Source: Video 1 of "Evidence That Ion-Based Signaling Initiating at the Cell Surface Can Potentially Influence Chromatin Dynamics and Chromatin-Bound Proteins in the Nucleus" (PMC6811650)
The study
The authors use fluorescent chromosome tags and a genome-encoded pH sensor in living Arabidopsis thaliana seedling roots to test whether a stimulus at the cell surface, extracellular ATP, affects chromatin motion and pH at chromatin in the nucleus.

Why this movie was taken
It shows one recording from the ATP experiments, in front view, of cells in the root transition zone. Green is SEpHluorinD-LacR, a nuclear pH-sensitive protein (dimmer when pH falls) that binds lacO repeats at locus 16:112 on chromosome 5; the line is homozygous, so the two alleles can appear as two bright dots per nucleus. Red is mApple marking the plasma membrane (CBL1-mApple) and inner nuclear membrane (SUN2-mApple). Confocal stacks of 21 planes, 1 µm apart, were taken every minute for about 30 min. ATP solution was pipetted through a hole in the cover slip at time point 13, during red acquisition. The printed clock advances in seconds, but each second appears to stand for one minute. Scale bar 20 µm.

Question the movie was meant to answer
What happens to the position and appearance of the root, its nuclei and the tagged sites over the recording, before, during and after the solution is added?

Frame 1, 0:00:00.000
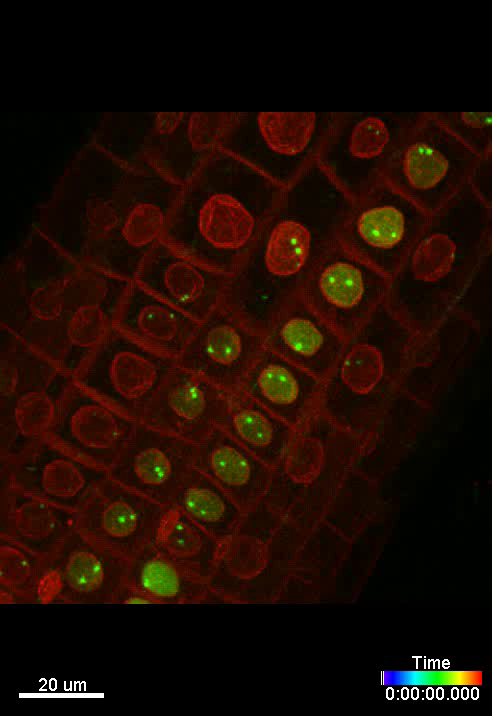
These are living cells of the root transition zone, where cells leave division and prepare to elongate. CBL1-mApple outlines cells arranged in files, and SUN2-mApple lines each nucleus, including curved lines across some larger nuclei that are probably folds of the envelope. SEpHluorinD-LacR binds lacO repeats on both copies of chromosome 5, so many nuclei carry two bright dots, while unbound protein fills the nucleoplasm. The dots thus report where the locus sits and, through their brightness, the pH next to it.

In other work, extracellular ATP is sensed by plasma-membrane receptors such as P2K1/DORN1, raising cytosolic calcium and shifting ion and proton fluxes. The experiment asks whether such a surface signal reaches chromatin, changing its pH or motion.

Before ATP, the tissue looks intact, with rounded to oval nuclei and continuous cell borders. The two alleles lie side by side in some nuclei and well apart in others, so they keep no fixed spacing; a single dot may be two alleles overlapping in projection. Neighbouring files differ strongly in nucleoplasmic sensor signal, probably because of expression level and depth more than pH. The useful comparison will therefore be each nucleus with itself over time.

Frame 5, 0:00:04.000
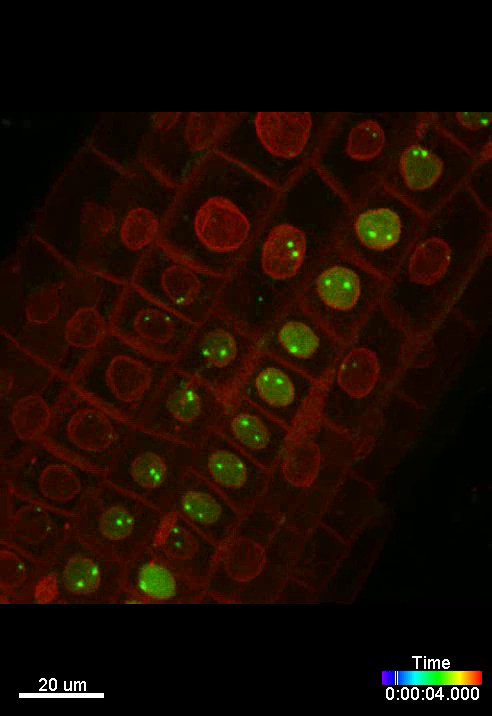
The root is still in its untreated baseline, about four minutes in if each clock second is one minute, and it shifts as a single body. Nuclei and cell borders move together by about 1 µm, roughly along the files toward the end with shorter cells, probably the tip side. That fits elongation of older cells pushing this region forward, though settling in the mount could do the same.

The tissue probably also shifts slightly in depth. Membrane faces between files come into view as broad patches, and the long envelope folds across the largest nucleus become less distinct. Slight nuclear rotation could also explain the folds. Both mApple markers are already fading, by nearly a fifth around the brightest nuclei, most likely through bleaching.

Within nuclei, the paired chromosome 5 loci ride along and largely keep their spacing and orientation, so little of their displacement is chromatin motion of its own. SEpHluorinD-LacR dims by only about 4%, gradually and in nearly all nuclei, as slow bleaching would do, so there is no sign of a sudden nuclear pH fall. This drift and fade must be subtracted before any ATP effect is judged.

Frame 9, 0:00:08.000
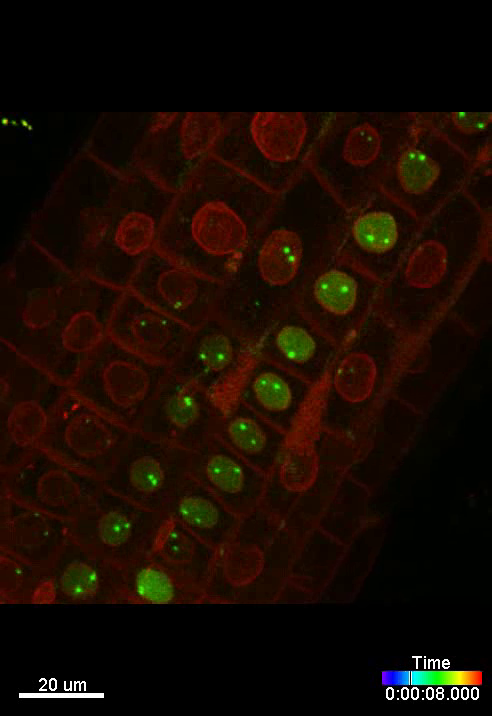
The root is still untreated and keeps sliding along its files in the presumed tip direction, by a further 1.2 µm or so, with nuclei and cell borders moving together. The slide is gradual, so slow elongation or settling still explains it better than a sudden disturbance.

The tissue is also moving in depth, now more clearly. Tilted membrane faces between files widen into dense CBL1-mApple patches, while one outer-file nucleus shrinks to a smaller SUN2-mApple ring and its neighbour nearly fades, as expected if only their caps remain within the imaged stack. Particles outside the root come into view too, which argues against membrane growth or nuclear shrinkage. On top of this, mApple keeps fading steadily, even in central nuclei that stay inside the stack, so bleaching probably adds to the loss.

Inside nuclei, the chromosome 5 alleles largely keep their spacing and orientation. SEpHluorinD-LacR dims by only another 4% or so on average, and gradually, more probably from bleaching and depth than from a pH fall. A slow fade after ATP would therefore not by itself indicate a response; an abrupt step would be more telling.

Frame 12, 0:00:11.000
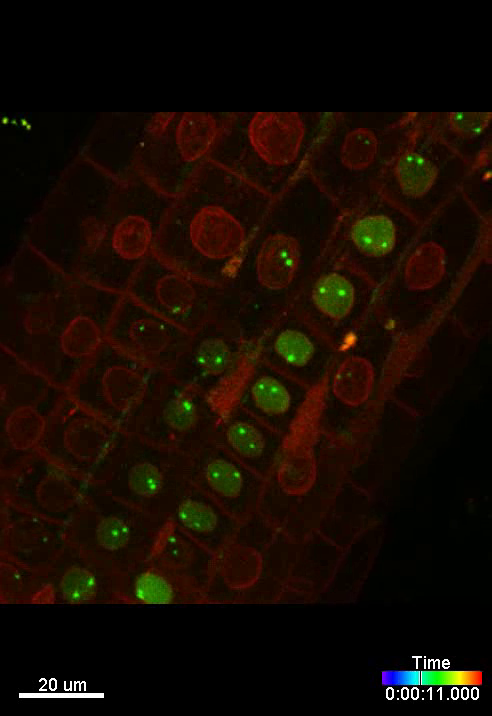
The root is still in its untreated baseline, just before ATP is due, and its slide toward the presumed tip continues, by about 1 µm in three minutes, slightly faster than at the start. Nuclei and cell borders again move together.

The root surface is now probably entering the imaged stack. Grainy streaks appear along grooves between files, and compact particles brighten there in both channels, as expected for autofluorescent or adhering surface material rather than either tag. The brightest particle moves with the neighbouring cells, so it is probably attached to the root. Several pale nuclei in the outer files meanwhile lose SUN2-mApple signal, partly as less of them remains in the stack. Bleaching must contribute, because mApple has now fallen by nearly half even around central nuclei that stay in view.

The chromosome 5 alleles largely keep their spacing and orientation. SEpHluorinD-LacR has lost only about a tenth of its nucleoplasmic signal since the start, gradually and with no step, so a sudden nuclear pH fall remains unsupported.

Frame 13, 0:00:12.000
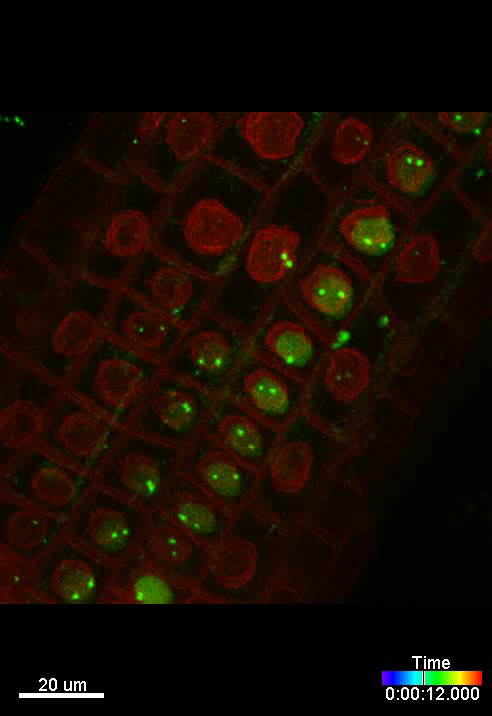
The ATP solution has just arrived, judging from its expected mark on the tissue: a sudden mechanical jolt caught between the two channels. SUN2-mApple envelopes and CBL1-mApple borders jump together by about 2 µm, mostly sideways and partly back against the earlier drift, while the chromosome 5 dots and nucleoplasmic sensor simply continue that drift. Nuclei therefore seem to spill from their envelopes, and one looks notched beside its allele pair. This is probably misregistration, with sensor planes taken before the push and red planes during it, rather than rupture or chromatin movement. Surface particles do shift in the sensor channel, by about 1.5 µm sideways as the envelopes do, so they may be loose or motion had begun when the surface planes were scanned.

The larger displacement is in depth. The mApple signal moves by several micrometres, far more than the earlier depth drift and opposite to it. Tilted membrane patches and surface particles therefore vanish from the red channel, while outer nuclei regain envelope signal.

SEpHluorinD-LacR shows no clear general dimming, but probably predates ATP contact, so it cannot yet report a response.

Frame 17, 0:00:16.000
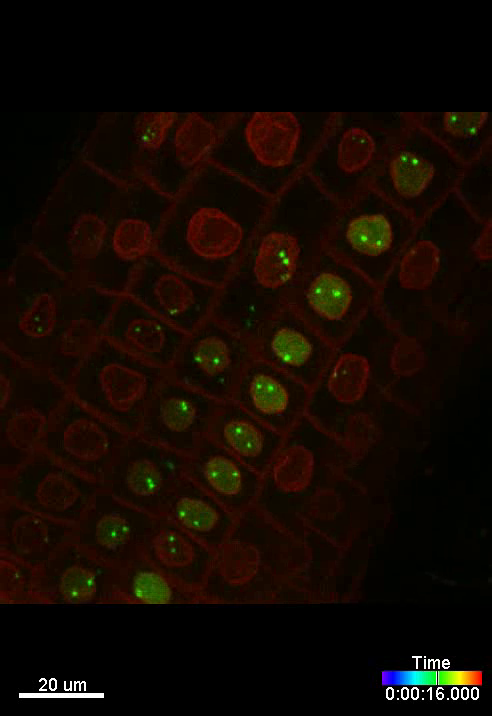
The main change after the push is a shared dimming of SEpHluorinD-LacR. One to two minutes after addition, at clock 14, the nucleoplasm drops by about 20% in all 14 bright nuclei within one time point, against only a few percent per step before. Less saturated allele dots dip too. By clock 16 several central-file nuclei and dots partly rebound, while flank nuclei stay low. This fits a rapid fall in nuclear pH; in other work, ATP but not buffer transiently dimmed related pHluorins at the plasma and nuclear membranes of root cells over a similar time (PMC4603945). A change in illumination is not excluded, as mApple fell slightly in the same step.

Depth is a poor explanation. The push moved nuclei about 6 µm relative to the stack one time point earlier, by clock 13, with little dimming. That shift removed the surface material and brought deeper nuclei and their allele pairs into view.

The nuclei came through intact. At clock 13 the root had sprung back by over 1 µm, SUN2-mApple again surrounded the nucleoplasm and the notch was gone, supporting misregistration. The allele pairs largely keep their spacing.

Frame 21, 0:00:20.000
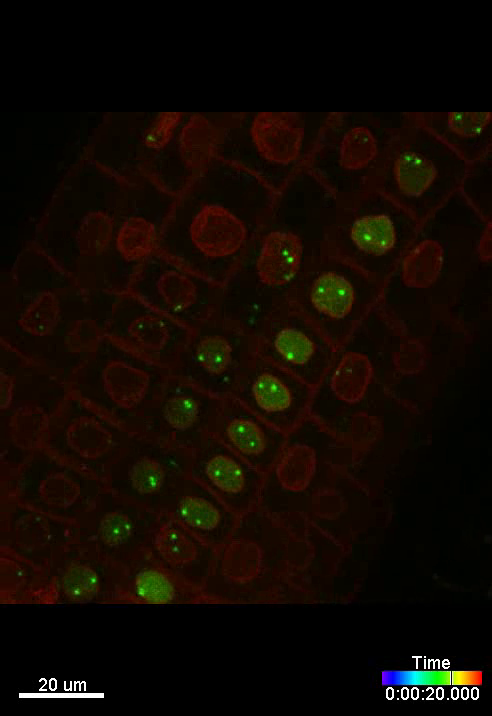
About seven to eight minutes after ATP was added, the root is creeping again as one body, by about 0.8 µm. It now moves mainly back along the files, away from the presumed tip, and partly across them, so forward push from elongating cells is a poor explanation. Slow recoil or settling after the pipetting push is more likely, though this does not exclude an ATP-driven growth change.

The root is also returning in depth, by a little over 1 µm, undoing part of the push. The deep left-flank nuclei that had entered the stack weaken as a result. Both mApple markers keep dimming, by about 15% around the bright nuclei, probably from the same bleaching as before rather than protein loss.

The chromosome 5 alleles mostly keep their spacing and orientation, so the locus shows no obvious large rearrangement. SEpHluorinD-LacR falls no further on average but stays about 15% below its level before addition. Nuclei nearer the tip regain a little and some at the opposite end still weaken. The earlier drop is therefore not fully reversed, though bleaching and depth prevent reading the remainder as pH alone.

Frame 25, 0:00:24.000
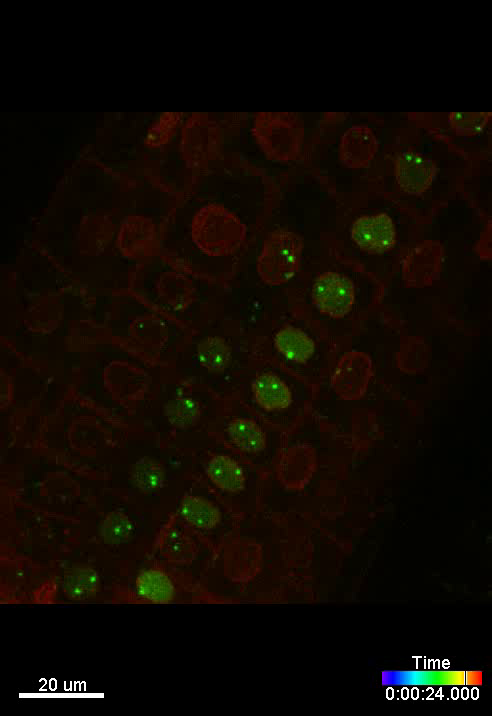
About 11 to 12 minutes after ATP was added, the root has nearly come to rest in the plane: it moves by only about 0.2 µm, so the earlier creep has slowed, as expected if the tissue was settling after the push. In depth it keeps returning, by roughly another 1 µm.

Both mApple markers keep fading at a steady rate. CBL1-mApple borders become hard to trace and SUN2-mApple envelopes look weaker in most files, but compression exaggerates the last step, so bleaching remains the main cause. The continuing depth return probably explains why one nucleus on the left flank, which came into view with the push, loses its chromosome 5 dots gradually over several minutes while its envelope fades. Nothing suggests that membranes or envelopes are breaking down.

The allele pairs in the clearest nuclei keep their spacing and orientation. SEpHluorinD-LacR weakens by up to about 12%, slowly and mostly away from the tip, while nuclei nearest the tip hardly change. There is no second shared step like the one soon after addition, and no large chromatin rearrangement is visible.

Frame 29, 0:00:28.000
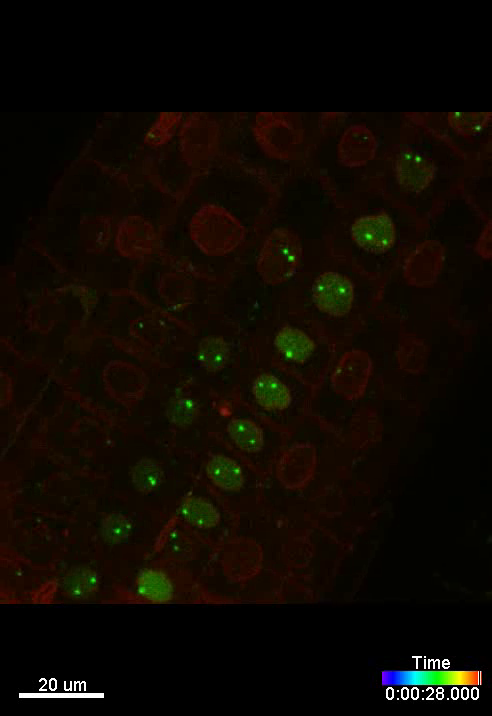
About 15 to 16 minutes after ATP was added, the root is at rest in the plane, moving by about 0.1 µm, but it is still returning in depth by roughly another 1 µm. A hazy patch and a thin streak strengthen on the left flank, resembling the surface material seen before the push, while several nearby SUN2-mApple envelopes fade. The surface is therefore probably re-entering the stack as those nuclei leave it. In total, a little over half of the depth push has been undone. Overall mApple signal continues its slow decline, consistent with bleaching.

A compact mApple spot appears between two files and brightens over about two minutes. It has no clear sensor signal; it could be a particle, a membrane patch or the cap of a nucleus.

Most chromosome 5 allele pairs keep their spacing and orientation, though in one central-file nucleus the projected spacing has widened slowly from about 3.4 to 4.3 µm since the start, beginning before ATP. Nuclear tilt or chromatin motion could explain it. SEpHluorinD-LacR is almost steady now, with no new shared change. Nucleoplasmic signal has not returned to its level before addition, but bleaching and depth would hide a slow pH recovery.

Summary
Cells of the root transition zone carry nuclei lined by SUN2-mApple, and CBL1-mApple marks their borders. SEpHluorinD-LacR binds the two chromosome 5 loci and also fills the nucleoplasm, so it reports locus position and nuclear pH. From clock 0 to 11 (about 11 minutes), the untreated root slid gradually along its files by about 3 µm, with nuclei and cell borders moving together. It also drifted over 1 µm in depth, bringing surface material into the stack, while mApple faded by nearly half around central nuclei.

At clock 12, adding ATP jolted the root by about 2 µm in the plane, between channels, so envelopes and sensor no longer overlapped. By 13 it had largely sprung back and nuclei were intact, which fits misregistration rather than rupture. In depth it had moved about 6 µm. At 14, nucleoplasmic sensor dropped by about 20% in all bright nuclei, then partly rebounded in the central file. The root crept back until about 20, then nearly stopped in the plane, while slowly undoing over half of the depth shift.

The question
For root and nuclear position the answer is clear: slow drift before addition (0–11), a jolt during it (12), then recoil and settling (13–28). Nuclei move with their cells and survive the push. The tagged sites mainly ride along, and most pairs keep their spacing to within about half a micrometre. A few change by up to about 0.9 µm, partly before ATP.

For appearance, mApple fades throughout and some nuclei enter or leave the stack. The sensor fades slowly before addition, then dims abruptly one to two minutes after it (compare 13, 14 and 16). That fits a nuclear pH fall. Small changes in chromatin mobility remain unresolved, because one-minute projections mix them with drift and depth. Without a mock addition here, the dimming cannot be assigned to ATP alone.

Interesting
1. Sensor level differs sharply between files, although SUN2-mApple shows nuclei in both. This could reflect cell-type promoter activity or transgene silencing, which operator repeats can trigger (PMC2820019). I am fairly confident of the difference, not the cause; transcript imaging with file-identity markers and a pH-insensitive reference would test it.

2. The sensor step at clock 14 is shared, fast and partly reversible. In other work, ATP but not buffer transiently dimmed related membrane-bound pHluorins in root cells, with the lowest signal near two minutes (PMC4603945), probably by proton entry. I am confident of the dimming, moderately of a pH cause, since depth barely changed then but mApple fell slightly too. A buffer-only push and a pH-insensitive nuclear reference would decide.

3. The root sprang back within a minute in the plane but took over 15 minutes to recover only part of its depth shift, suggesting an elastic root in a slowly settling mount. The push may also be a stimulus: in other work, adding control solution alone raises root calcium (PMC10286661). The recovery is clear, the signalling a guess; buffer pushes with a calcium reporter, with and without P2K1, would separate force from ATP.

